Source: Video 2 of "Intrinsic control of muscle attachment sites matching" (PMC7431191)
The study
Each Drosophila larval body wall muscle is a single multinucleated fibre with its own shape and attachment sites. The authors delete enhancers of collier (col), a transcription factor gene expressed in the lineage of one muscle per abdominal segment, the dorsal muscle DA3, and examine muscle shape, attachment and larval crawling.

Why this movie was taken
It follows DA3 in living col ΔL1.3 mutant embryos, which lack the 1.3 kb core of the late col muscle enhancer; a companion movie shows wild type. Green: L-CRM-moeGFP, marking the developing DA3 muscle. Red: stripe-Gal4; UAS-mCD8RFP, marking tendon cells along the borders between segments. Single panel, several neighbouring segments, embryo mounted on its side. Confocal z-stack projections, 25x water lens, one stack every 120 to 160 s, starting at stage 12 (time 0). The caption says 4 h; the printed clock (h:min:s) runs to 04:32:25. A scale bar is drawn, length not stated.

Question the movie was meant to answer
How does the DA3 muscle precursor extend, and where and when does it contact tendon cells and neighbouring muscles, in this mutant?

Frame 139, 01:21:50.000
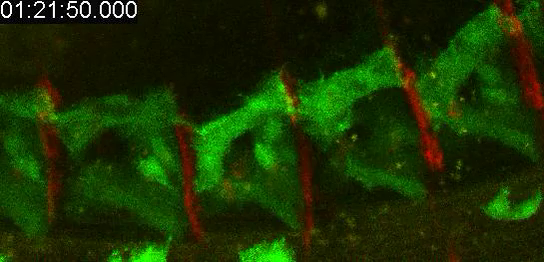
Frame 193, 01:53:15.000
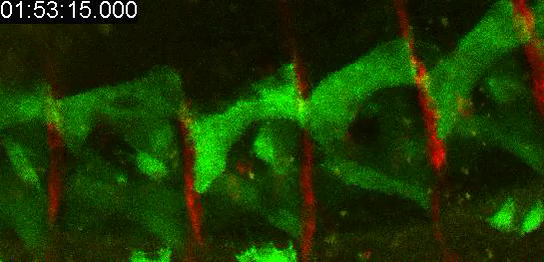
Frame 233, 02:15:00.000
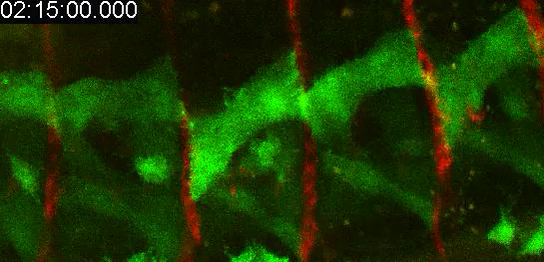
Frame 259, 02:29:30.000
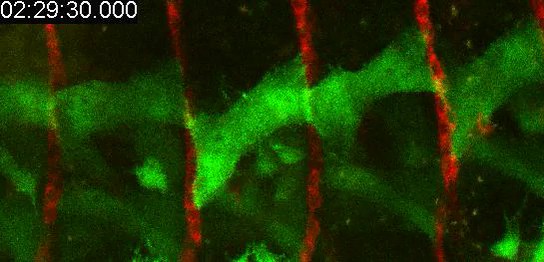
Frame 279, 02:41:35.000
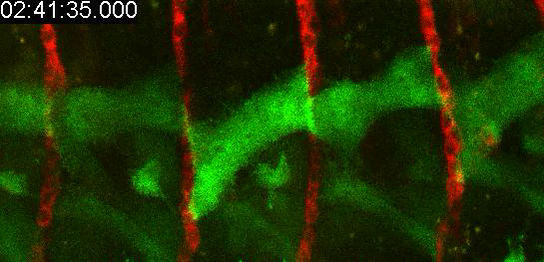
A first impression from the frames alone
Reporter levels separate between muscles, and the muscle that stays bright keeps the ventral site. Frames: the third is much brighter than the second by 01:02. The second and fourth dim between about 02:00 and 03:20 while the third holds. Established: late col transcription involves Col autoregulation. Inference: self-maintenance may survive in one syncytium and collapse in its neighbours, with reporter brightness foreshadowing attachment. Against a simple rule, the fourth roughly matched the third at 01:17, and the fifth turned oblique although dimmer. The reporter also binds actin, so actin content and depth matter.

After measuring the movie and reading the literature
Mutant muscles grow unequal in reporter brightness
In one fly embryo lacking a late enhancer of the muscle gene collier, three neighbouring copies of the same muscle became up to three times different in reporter brightness, whereas three copies in the one wild-type film became nearly equal; the cause was not tested, and brightness did not reliably tell where a muscle attaches.

The cause proposed for this finding could not be tested on the movie, and the attachment rule came out against it, so the claim kept is narrow: in one mutant embryo, DA3 reporter levels diverge.

Each DA3 muscle should be the same muscle repeated along the body. In the wild-type film, three neighbouring DA3 muscles differ 1.6-fold at first but agree within 8% by 03:05 (CV 0.19 to 0.03). In the col ΔL1.3 embryo the third exceeds the second 1.5-fold at 00:18, 2.3-fold at 01:12 and 3-fold by 02:56, and the spread over muscles 2-4 rises from 0.14 to 0.45. Neighbouring non-DA3 cells match across segments up to 01:29, when DA3 already differs twofold; after that these controls are mixed.

Several measurements go against the original wording. The third rises until about 02:56 rather than holding. The second fades modestly. The first muscle brightens until about 02:24. The fourth's clearest fall is one 2-min step (87 to 60) that the second and third do not share, and an earlier loss in the fourth reversed when acquisition restarted. I read both as optical (inference).

Self-maintenance needs the Col-binding enhancer, which is deleted from the endogenous gene; the authors detect col transcription in 0 of 24 mutant segments at stage 14 and no Col protein. A rare escape of up to about 12% is not excluded. The transgene keeps its enhancer, and Col-site mutation in related reporters lowers DA3 expression. As 4 of 15 mutant founders still transcribe col, unequal residual Col read by a stable reporter is my leading explanation at about 45%. Depth, thickness, actin and nuclear number remain open.

Brightness as a forecast of attachment: of four scoreable muscles, third and fifth hold a ventral site. Three of four comparisons agree, but the fifth is dimmer than the fourth; such agreement is expected by chance one time in three. Timing of lobe and brightness differences cannot be ordered.

The paper prints the third and fourth side by side in Fig. 4B, the brighter drawn branched, without comment on brightness, and argues between genotypes that more residual Col gives incomplete transformation. Variable col activation in adjacent wild-type hemisegments is published. What is left is a within-embryo example from one embryo. Live col transcription with a Col-independent membrane marker in many segments would test it.

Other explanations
1. Self-maintained col in the third, collapse in neighbours (first reader; about 7%). Against: the Col site is deleted at the endogenous gene; col transcripts and Col protein are absent from mutant DA3 at stage 14; the first muscle brightens rather than collapses. Not excluded: 0/24 allows up to about 12% escapers (my 95% bound), similar to normal plus branched muscles (11.5%).

2. Depth, z-range and projection (about 20% as main cause; a contributor in any case). For: abrupt and reversible losses in the fourth and fifth; wild-type muscles also differ 1.6-fold early; control strips diverge after 01:50. Against as main cause for third versus second: matched strips up to 01:29 while DA3 already differs 2.1-fold; the ratio stays above 2 for over two hours. Projection type is not stated in the Methods passage.

3. Geometry, actin content or thickness (about 15%). For: the reporter binds actin; the third is narrower (37 vs 46 px). Against: width times brightness still differs 5184 to 2399 at 02:46. Thickness not measurable.

4. Different numbers of fused or reporter-active nuclei (about 8%). Untested; wild-type adjacent hemisegments already differ in col-active nuclei (PMC5466778).

5. Bleaching or display scaling (under 3%): acts on the whole field.

BRIGHTNESS FORESHADOWS ATTACHMENT: not supported. Four muscles are scoreable. Third and fifth hold a ventral site, second and fourth do not. Brightness order at 02:24 is third 162, fourth 109, fifth 85, second 69: 3 of 4 ventral/non-ventral pairs agree, 1 of 4 (fifth below fourth) disagrees. Agreement this good arises by chance in 2 of 6 arrangements. The fifth lies at the image edge where depth matters. Order in time is also unresolved: at 00:37 the third's lobe was slightly longer (55 vs 41 px) when the fourth was as bright, the lobes were nearly equal at 01:02-01:29, and later both differences grew together.

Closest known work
NEAREST: PMC7431191 (source, opened). Same muscles and images; residual Col is linked to branched versus transformed muscles between genotypes. Left as new: divergence over time between neighbouring muscles of one mutant embryo, against convergence in wild type.
PMC5466778 (Bataillé 2017, opened by passages): in wild type, numbers of col-transcribing nuclei vary between adjacent hemisegments and activation is called stochastic. Differs: wild type, fixed embryos, no link to attachment.
PMC4954755 (Dubois 2016, opened by passages): same reporter in other identity mutants; lost in most eya segments, partial or complete DA3>DA2 otherwise; moeGFP stability stated. Differs: other genes, fixed.
PMC4512700 (de Taffin 2015, opened by passages): mutating the Col site severely reduces a related reporter in DA3. No segment variability in the passages read.
PMC8222376 (search abstract only): incompletely penetrant extra or split muscles in ap/lms mutants.
Enriquez 2012, which described the reporter, was not found and not read.

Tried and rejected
- That the frame-95 splice creates the third/second difference: rejected (ratio 1.34-1.46 before the disturbance, above 2 from 01:12 on), but the disturbance just before it affects the second, fourth and fifth.
- That all of segment 2 is dim or deep: rejected up to 01:29 by matched strips; later strips and spots are mixed and cannot decide.
- That brightness precedes the lobe difference: lobe heights could not order the events.
- Cross-profile widths before about 01:30 are unreliable because sibling muscles overlap.
- The fifth's brightness before about 01:45 is unreliable (local background close to core).
- Muscle 1 cannot be scored for attachment: its anterior end is out of frame.

